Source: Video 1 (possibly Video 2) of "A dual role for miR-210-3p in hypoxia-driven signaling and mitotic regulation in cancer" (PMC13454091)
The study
The authors transfect cancer cell lines with a mimic of the hypoxia-induced microRNA miR-210-3p, or with a non-targeting control miRNA, and compare gene expression, growth and cell division.

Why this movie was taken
It is one of a pair of live-cell recordings of MCF7 human breast cancer cells, one of control-transfected cells (Ct, Video 1) and one of cells given the miR-210-3p mimic (miR, Video 2). The treatment in this file is therefore not certain. Imaging is label-free phase contrast in greyscale; there is no fluorescent marker. It is a single panel with black side bars. The methods state one image every 5 min for up to 17 h; the file has 205 frames, which would fit that, but no clock is visible in the frames supplied. Scale bar 20 µm.

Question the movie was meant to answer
Do cells in the field enter division, and if so, how does each division proceed and how long does it take from cell rounding to complete separation of the daughters?

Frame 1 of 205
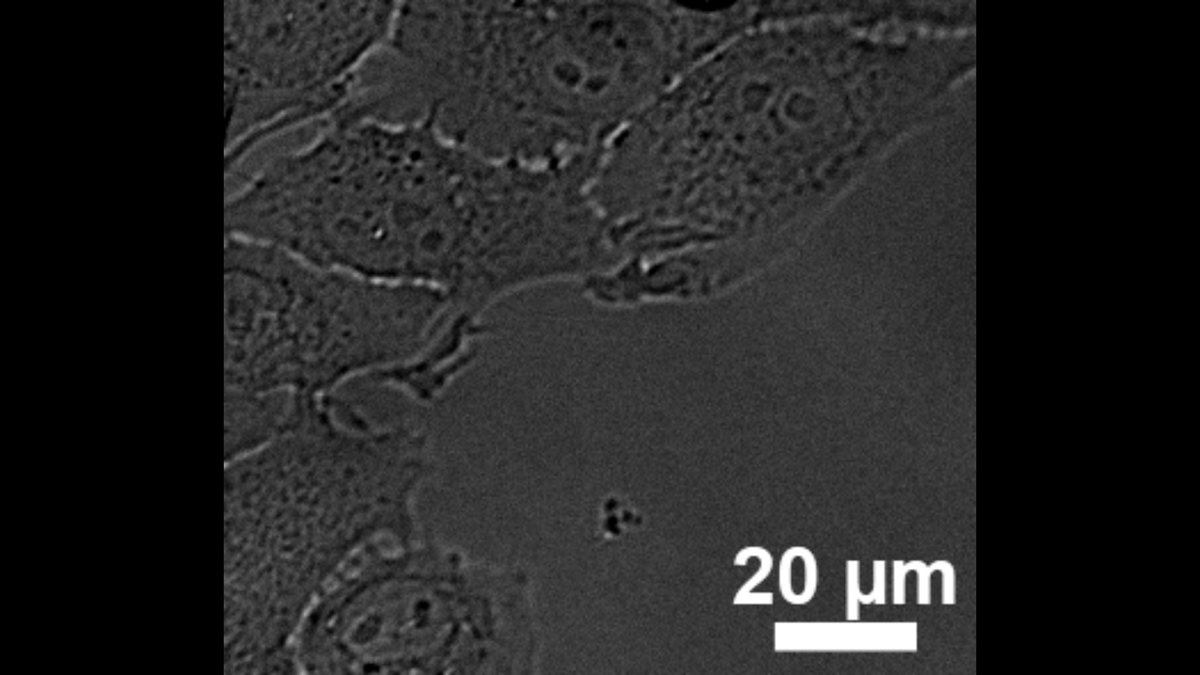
These MCF7 cells form an epithelial island bordering bare substrate, and all but one of the cells seen clearly are in interphase. They are flat and spread, and their nuclei hold dark, rounded nucleoli; nucleoli disassemble as a cell enters mitosis, so their presence marks cells that are not dividing. The exception is a broad cell at the margin whose interior is evenly and finely granular, without a nuclear outline or nucleoli. It is still spread, so it could be in prophase, or its nucleus may simply lie out of focus or outside the field. Neighbours meet along bright, beaded borders, probably the E-cadherin-based contacts typical of MCF7, where membranes overlap and thicken. At the free edge the cells extend thin, nearly featureless lamellae, and the ridged folds there are probably actin-driven ruffles. Small granules and vesicles, which could include lipid droplets, fill the cytoplasm around the nuclei.

To divide, such a cell normally loosens its adhesions and rounds up under cortical tension, aligns its chromosomes on a spindle, separates them, and cleaves with an actomyosin ring before the daughters respread and cut their bridge. Hypoxia induces miR-210-3p, and in other cell lines it targets the mRNA of the mitotic kinase PLK1, whose loss arrests mitosis (PMC4861912), so excess mimic could plausibly delay or derail these steps. Whether these cells received mimic or control is unknown. No cell is rounded yet, which gives the baseline from which any rounding can be timed.

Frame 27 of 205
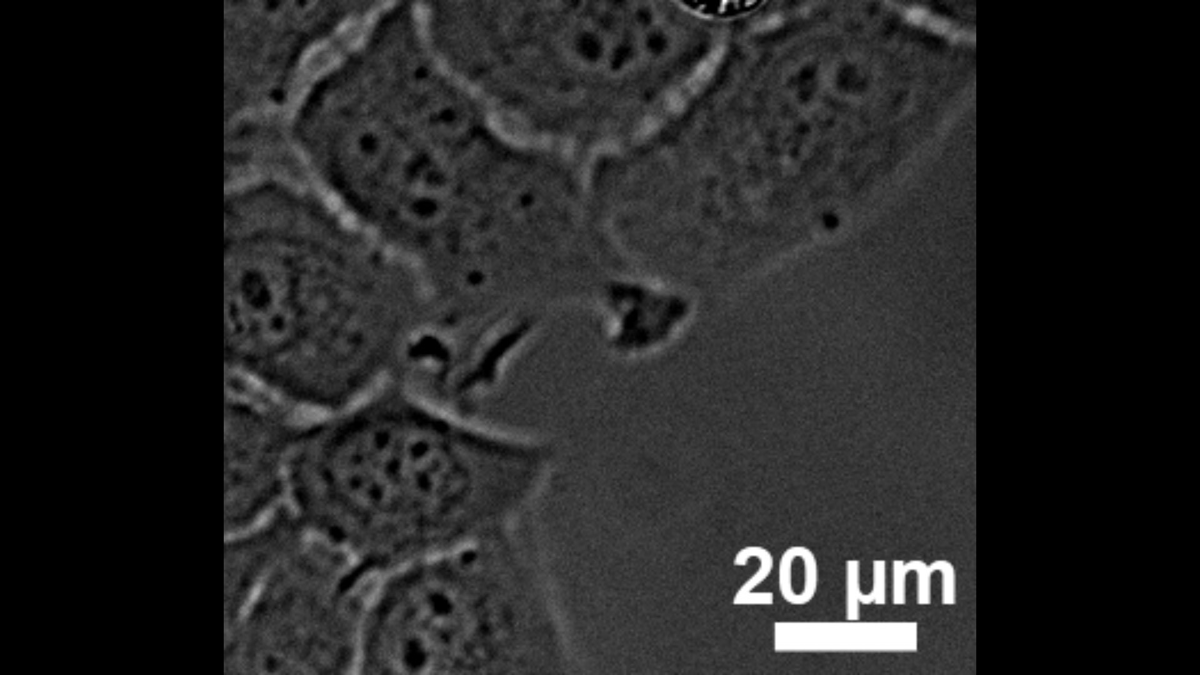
The granular cell at the free margin goes through mitosis at the edge of the field, and its daughters reach early G1. The cell pulled in its lamella, probably as focal adhesions disassembled, and within about 25 minutes became a compact, refractile sphere, leaving thin retraction fibres on the substrate. Some 20–30 minutes after it began to round (nominal 5-minute interval), the single sphere is replaced within one frame by two smaller round bodies, the upper about 16 µm wide and lifted out of focus, the other below it. Part of the pair lies outside the field, so anaphase and the furrow itself cannot be seen, but this is what cleavage would produce.

Both bodies then respread over about 20 minutes, probably as cortical tension falls and adhesions re-form, and a bright border forms between them. The upper daughter becomes angular and extends a lamella onto bare substrate. Its nucleus holds many small nucleoli, as expected when rRNA genes restart at several chromosomal sites after mitosis, before nucleoli fuse. Its sister is probably the granular cell that flattens directly below it. Abscission is not visible, so complete separation cannot be timed. The other spread cells followed here remain in interphase, ruffling at their free edges, while a detached granular cell drifts past.

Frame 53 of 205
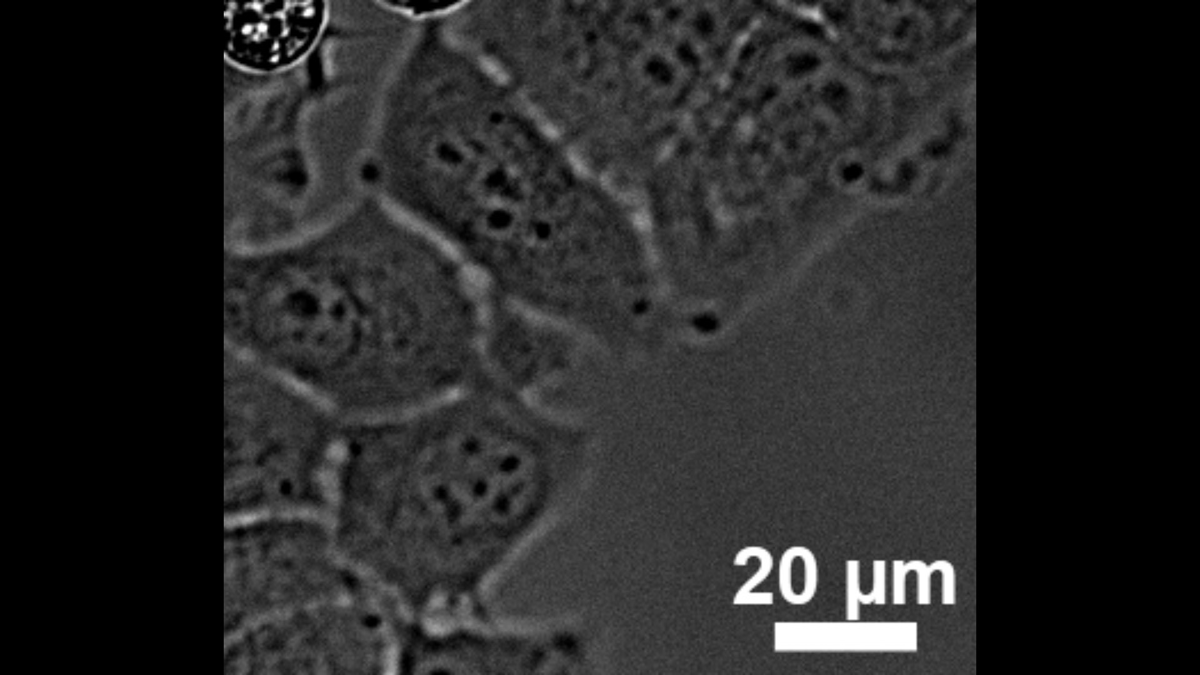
A cell at the island's outer edge of the field probably divides during these roughly two hours (nominal timing), while the rest of the island creeps onto bare substrate. This previously flat neighbour of the far marginal cell rises into a dark, bright-rimmed sphere for about half an hour, only partly in view. Within 5–10 minutes it is replaced by a smaller sphere about 17 µm wide, which flattens within another 10 minutes and regains a dark nucleolus. Mitotic rounding, cleavage and respreading of one daughter would produce this, though the furrow lies outside the field and rounding without division cannot be excluded.

The left-hand cells' nuclei shift outward by about 11 µm, while the nucleus of the marginal cell farther along the edge barely moves, so this is migration rather than stage drift. Lamellae probably pull each cell forward while junctions carry the tension between neighbours; a smooth, concave bay in the margin persists until late in the interval, then thin lamella largely fills it.

The postmitotic cell has spread further, and its nucleus holds about six or seven separate nucleoli, fewer than before, consistent with gradual fusion in early G1.

A refractile, coarsely granular sphere has entered at the island's interior side. It stays round for over an hour without a visible chromosome plate or furrow, so a dying or detached cell seems likelier than a dividing one, though a stalled mitosis cannot be excluded.

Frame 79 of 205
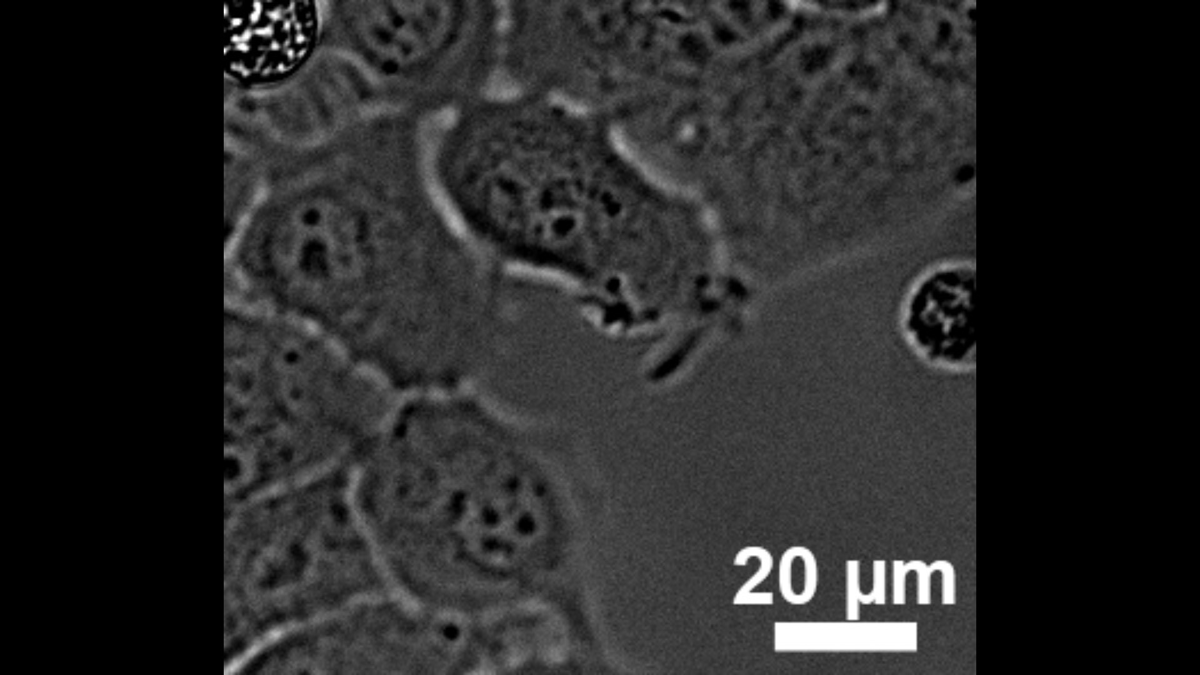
No cell divides over these roughly two hours (nominal timing), but the marginal cell beside the bay draws in late. It stays broad and angular for most of the interval, then within the last 20 minutes becomes a compact oval with thickened bright borders and a folded, ruffling free edge. Actomyosin contraction and weakened adhesion would produce this, perhaps as mitotic rounding begins or simply as a protrusion–retraction cycle. Its nucleoli are still visible, so it is no further than early prophase.

Its inner neighbour meanwhile spreads a broad lamella into the bay, whose earlier filling proved temporary. Flap-like membrane overlaps repeatedly form and vanish at their shared junction, so this contact is being remodelled. The postmitotic cell keeps about six nucleoli.

The interior sphere remains round, now for over three hours in total, which further favours a dying or detached cell. A second granular sphere appears within 20 minutes over previously bare substrate, so it probably drifted in rather than arising by division there.

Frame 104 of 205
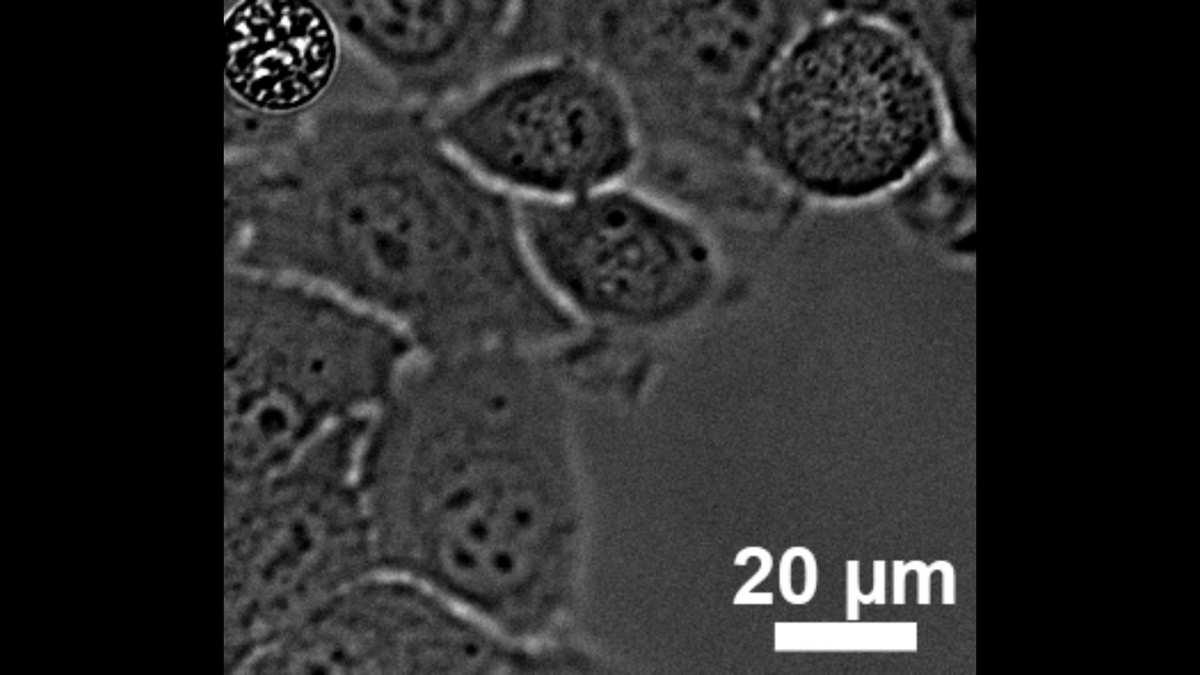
The marginal cell beside the bay completes mitosis and cleaves. Its distinct nucleoli fade into a granular nucleus within about 20 minutes, as expected when they disassemble in prophase. It then pulls in its corners and becomes a refractile sphere within 10–15 minutes, probably as Cdk1 activity loosens adhesions and raises cortical tension. A dark band lies across the middle of the sphere from about 10 minutes after rounding, very probably the metaphase plate. Some 25 minutes later the cell is elongated and waisted, with two parallel dark bars about 13 µm apart, each lying the same way as the earlier band: sister chromosomes separated in anaphase while an actomyosin furrow closes between them. Five minutes after that, two similar-sized spheres meet at a narrow neck. Rounding to deep furrowing takes about 40–45 minutes (nominal timing), with no sign of prolonged arrest.

Within another 30 minutes the daughters flatten and dark spots return to their nuclei, placing them in late telophase or early G1. A small dark link between them is probably the midbody bridge, so final separation is unproven. The earlier retraction partly reversed before this rounding, so it was probably a ruffling cycle.

Farther along the margin, a previously flat neighbour has rounded within about 10 minutes into a sphere about 25 µm across without visible nucleoli, probably also entering mitosis. The interior sphere remains unchanged.

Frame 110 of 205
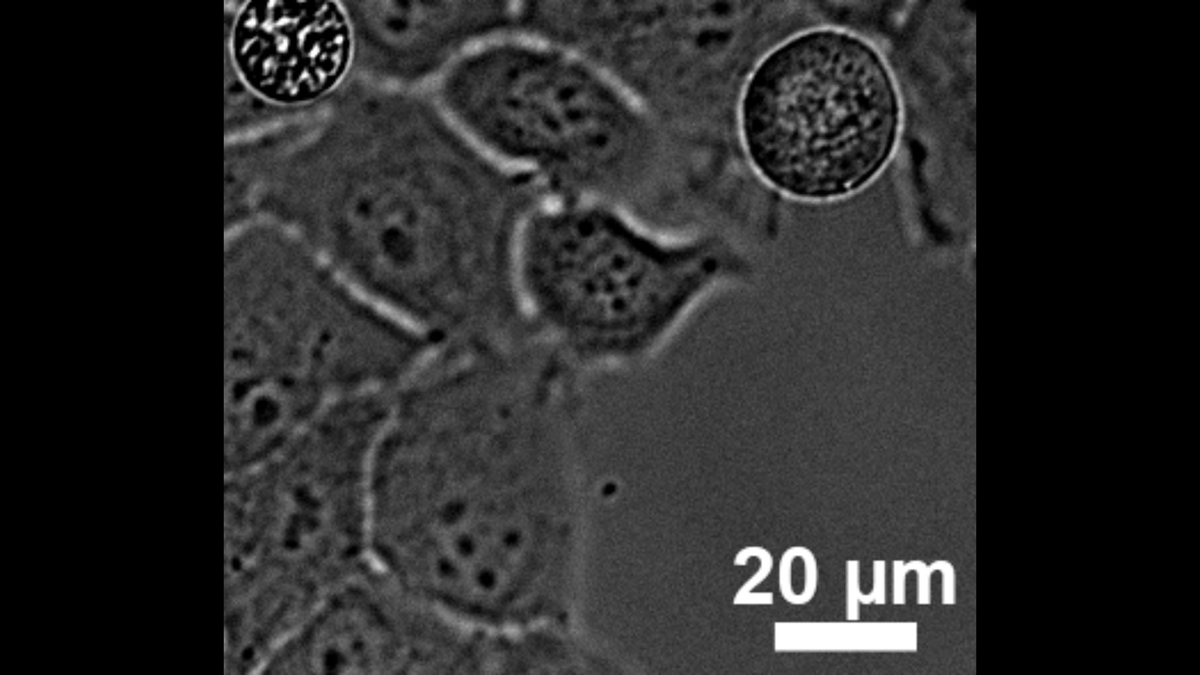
The two daughters have entered early G1 and are respreading while probably still tethered. Over about 30 minutes (nominal timing), their granular nuclei gain sharper outlines and several small dark nucleoli each. This fits rRNA transcription restarting at separate chromosomal sites as Cdk1 activity stays low, and the earlier postmitotic cell looked similar. Spreading is uneven: the outer daughter, at the free margin, soon forms an angular lamella and draws out into a point along the margin, while the inner one flattens against its neighbours. Actin-driven protrusion and new adhesions probably do this work. The narrow link between them changes from a dark neck to small beaded densities, perhaps a midbody remnant, but abscission cannot be seen, so complete separation remains untimed.

The rounded cell farther along the margin shrinks in outline from about 25 to 22 µm and gains a smooth, refractile rim, probably as rising cortical tension completes mitotic rounding. It shows no clear chromosome plate or furrow, so it has not begun cleavage after at least 30 minutes round.

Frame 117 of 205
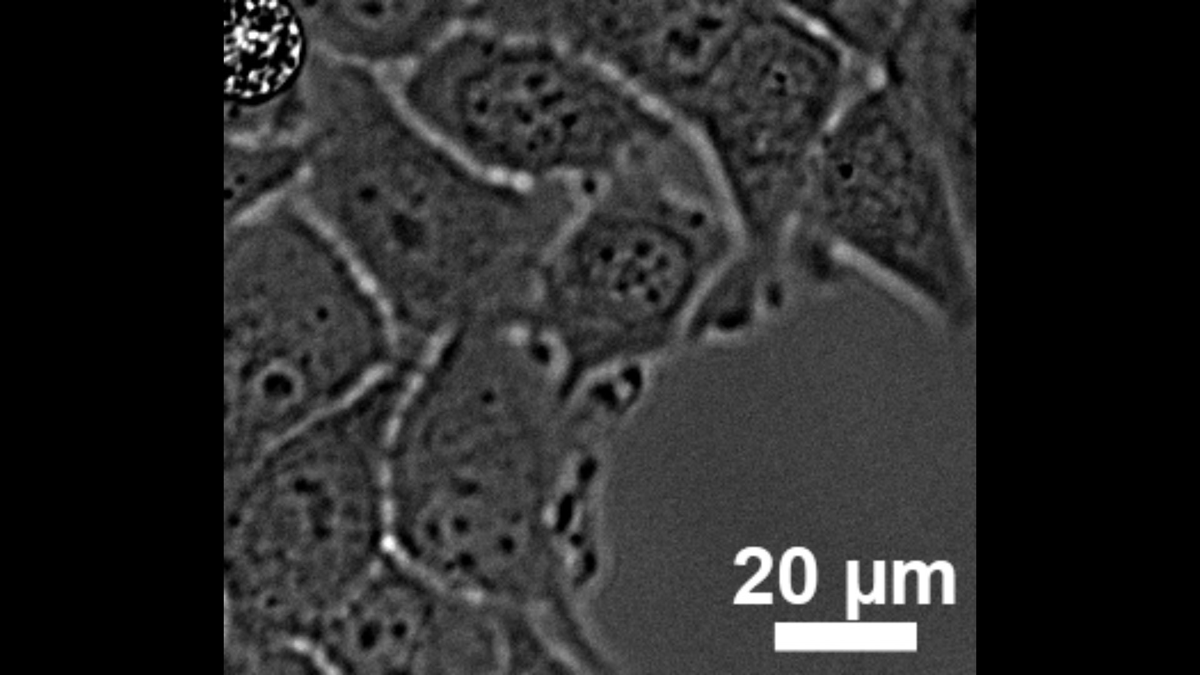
The rounded marginal cell divides, and its daughters exit mitosis quickly. It elongates and indents on both sides within 5 minutes, and by 10 minutes it is two similar-sized spheres joined at a narrow contact (nominal timing). This is what anaphase elongation followed by actomyosin ring constriction would produce, although no chromosomes are resolved. The deep furrow comes about 40–45 minutes after the cell drew in and rounded, nearly the same as in the earlier marginal division, so this one also goes through without prolonged arrest.

The daughters stay refractile briefly, then flatten within about 25 minutes of furrowing, probably as cortical tension falls and adhesions re-form. One pushes a narrow lamella to the free edge, and bright borders form between it and the earlier daughters, restoring epithelial contact. The new nuclei are still indistinct, while the older pair show clear outlines and multiple nucleoli, as expected further into G1. Abscission cannot be seen in either pair.

Late in the interval, the first postmitotic cell's smooth free edge breaks into ruffles.

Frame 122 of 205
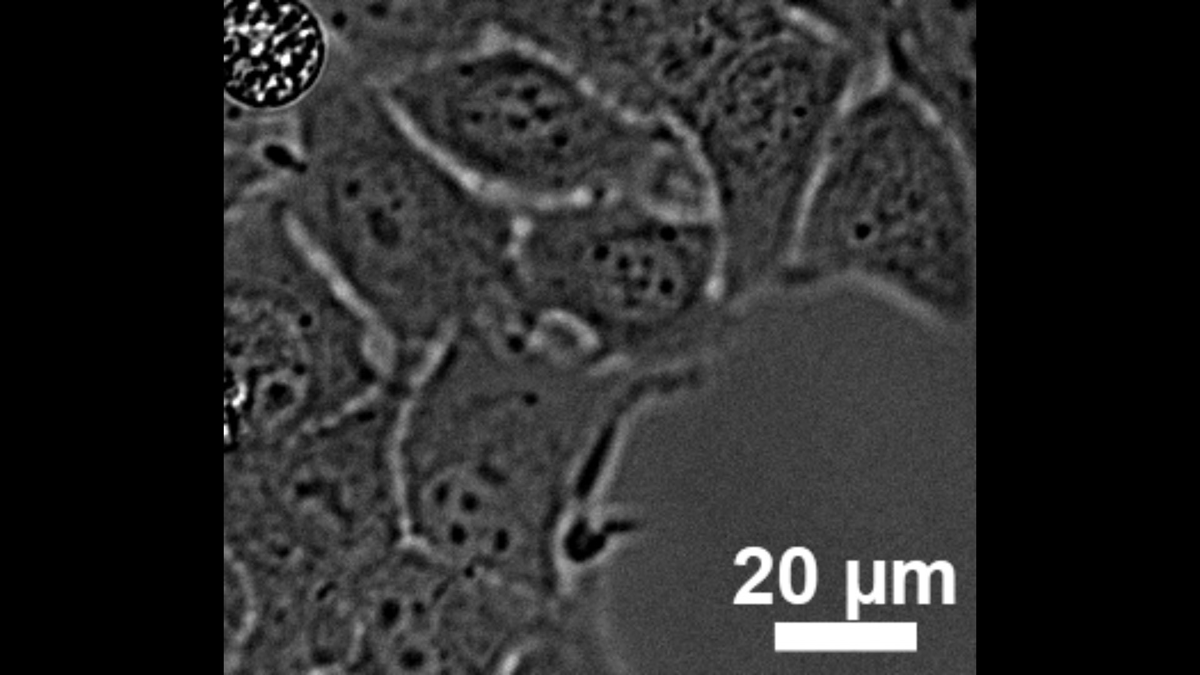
The second pair of daughters settles into early G1, rebuilding both nuclei and the contact between them. Their granular nuclei gain clearer outlines and small dark spots, probably emerging nucleoli, about 50 minutes after furrowing (nominal timing), much as the earlier pair's did. A bright, nearly straight border forms between these sisters within about 10 minutes, and their free edge smooths, suggesting that adhesion and cortical tension are re-established. Abscission is still not visible.

The older sisters keep many separate nucleoli, but their shared border remains dynamic: membrane flaps overlap, sharpen and shift within single frames. A small dark body stays near this border, perhaps a midbody remnant, though a vesicle is equally possible. Beside the outer one, a curved ruffle closes into a ring and partly reopens, resembling a macropinocytic cup.

Lamellae advance several micrometres into the bay. The first postmitotic cell keeps ruffling there and shows five separate nucleoli, fewer than the six or seven of its early G1, consistent with partial fusion as G1 proceeds. A second coarse granular body appears at the field edge, over a cell on the island's interior side. No new division begins.

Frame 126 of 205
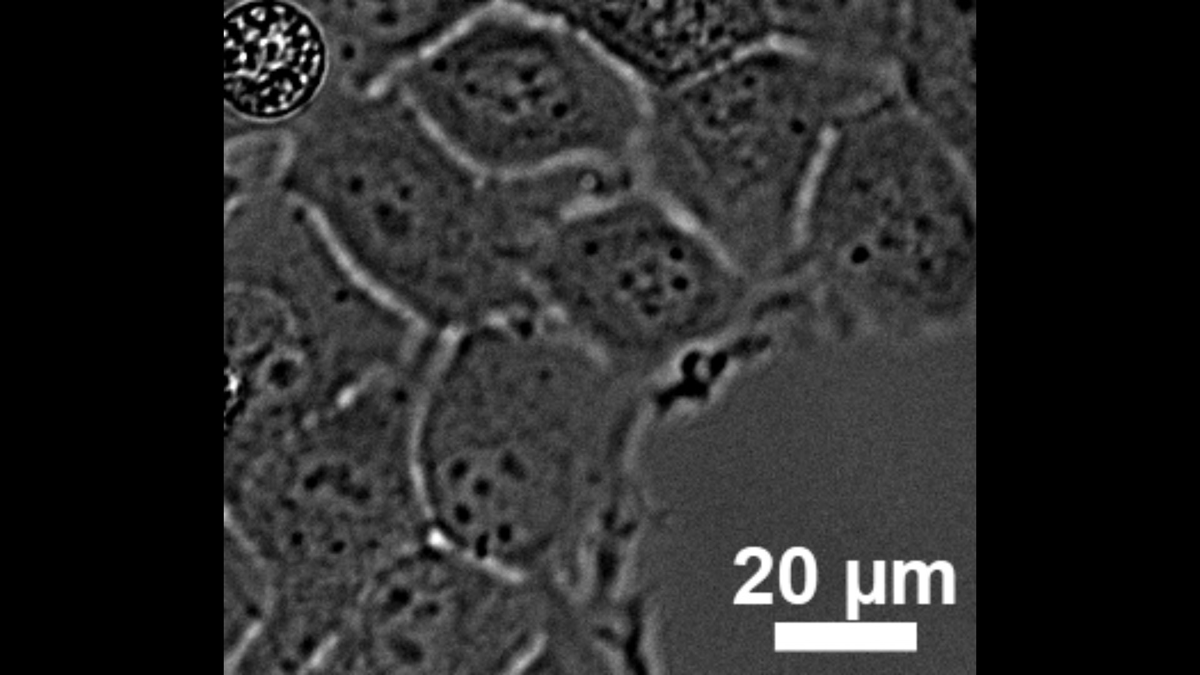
The older sister cells lose most of their shared contact as the neighbour behind them pushes cytoplasm between them. Their long common border breaks into paired flaps within 10 minutes (nominal timing). By 15–20 minutes two separate bright borders flank the wedge, leaving the sisters touching only at a narrow neck, probably through lamellar protrusion combined with junction turnover. A small dark or ring-like body stays near this neck, favouring a midbody remnant over a wandering vesicle, but abscission remains unproven.

About 70 minutes after furrowing, the second pair keeps its straight shared border, and the outer daughter's smooth free edge gives way to a thin, irregular lamella several micrometres into the bay, as expected of G1 respreading. The curved ruffle flattens and fades without leaving a visible vesicle, weakening the macropinocytosis reading.

The first postmitotic cell keeps its five nucleoli. An interior cell turns darker and coarser in the last frame, perhaps contracting; no furrow is seen.

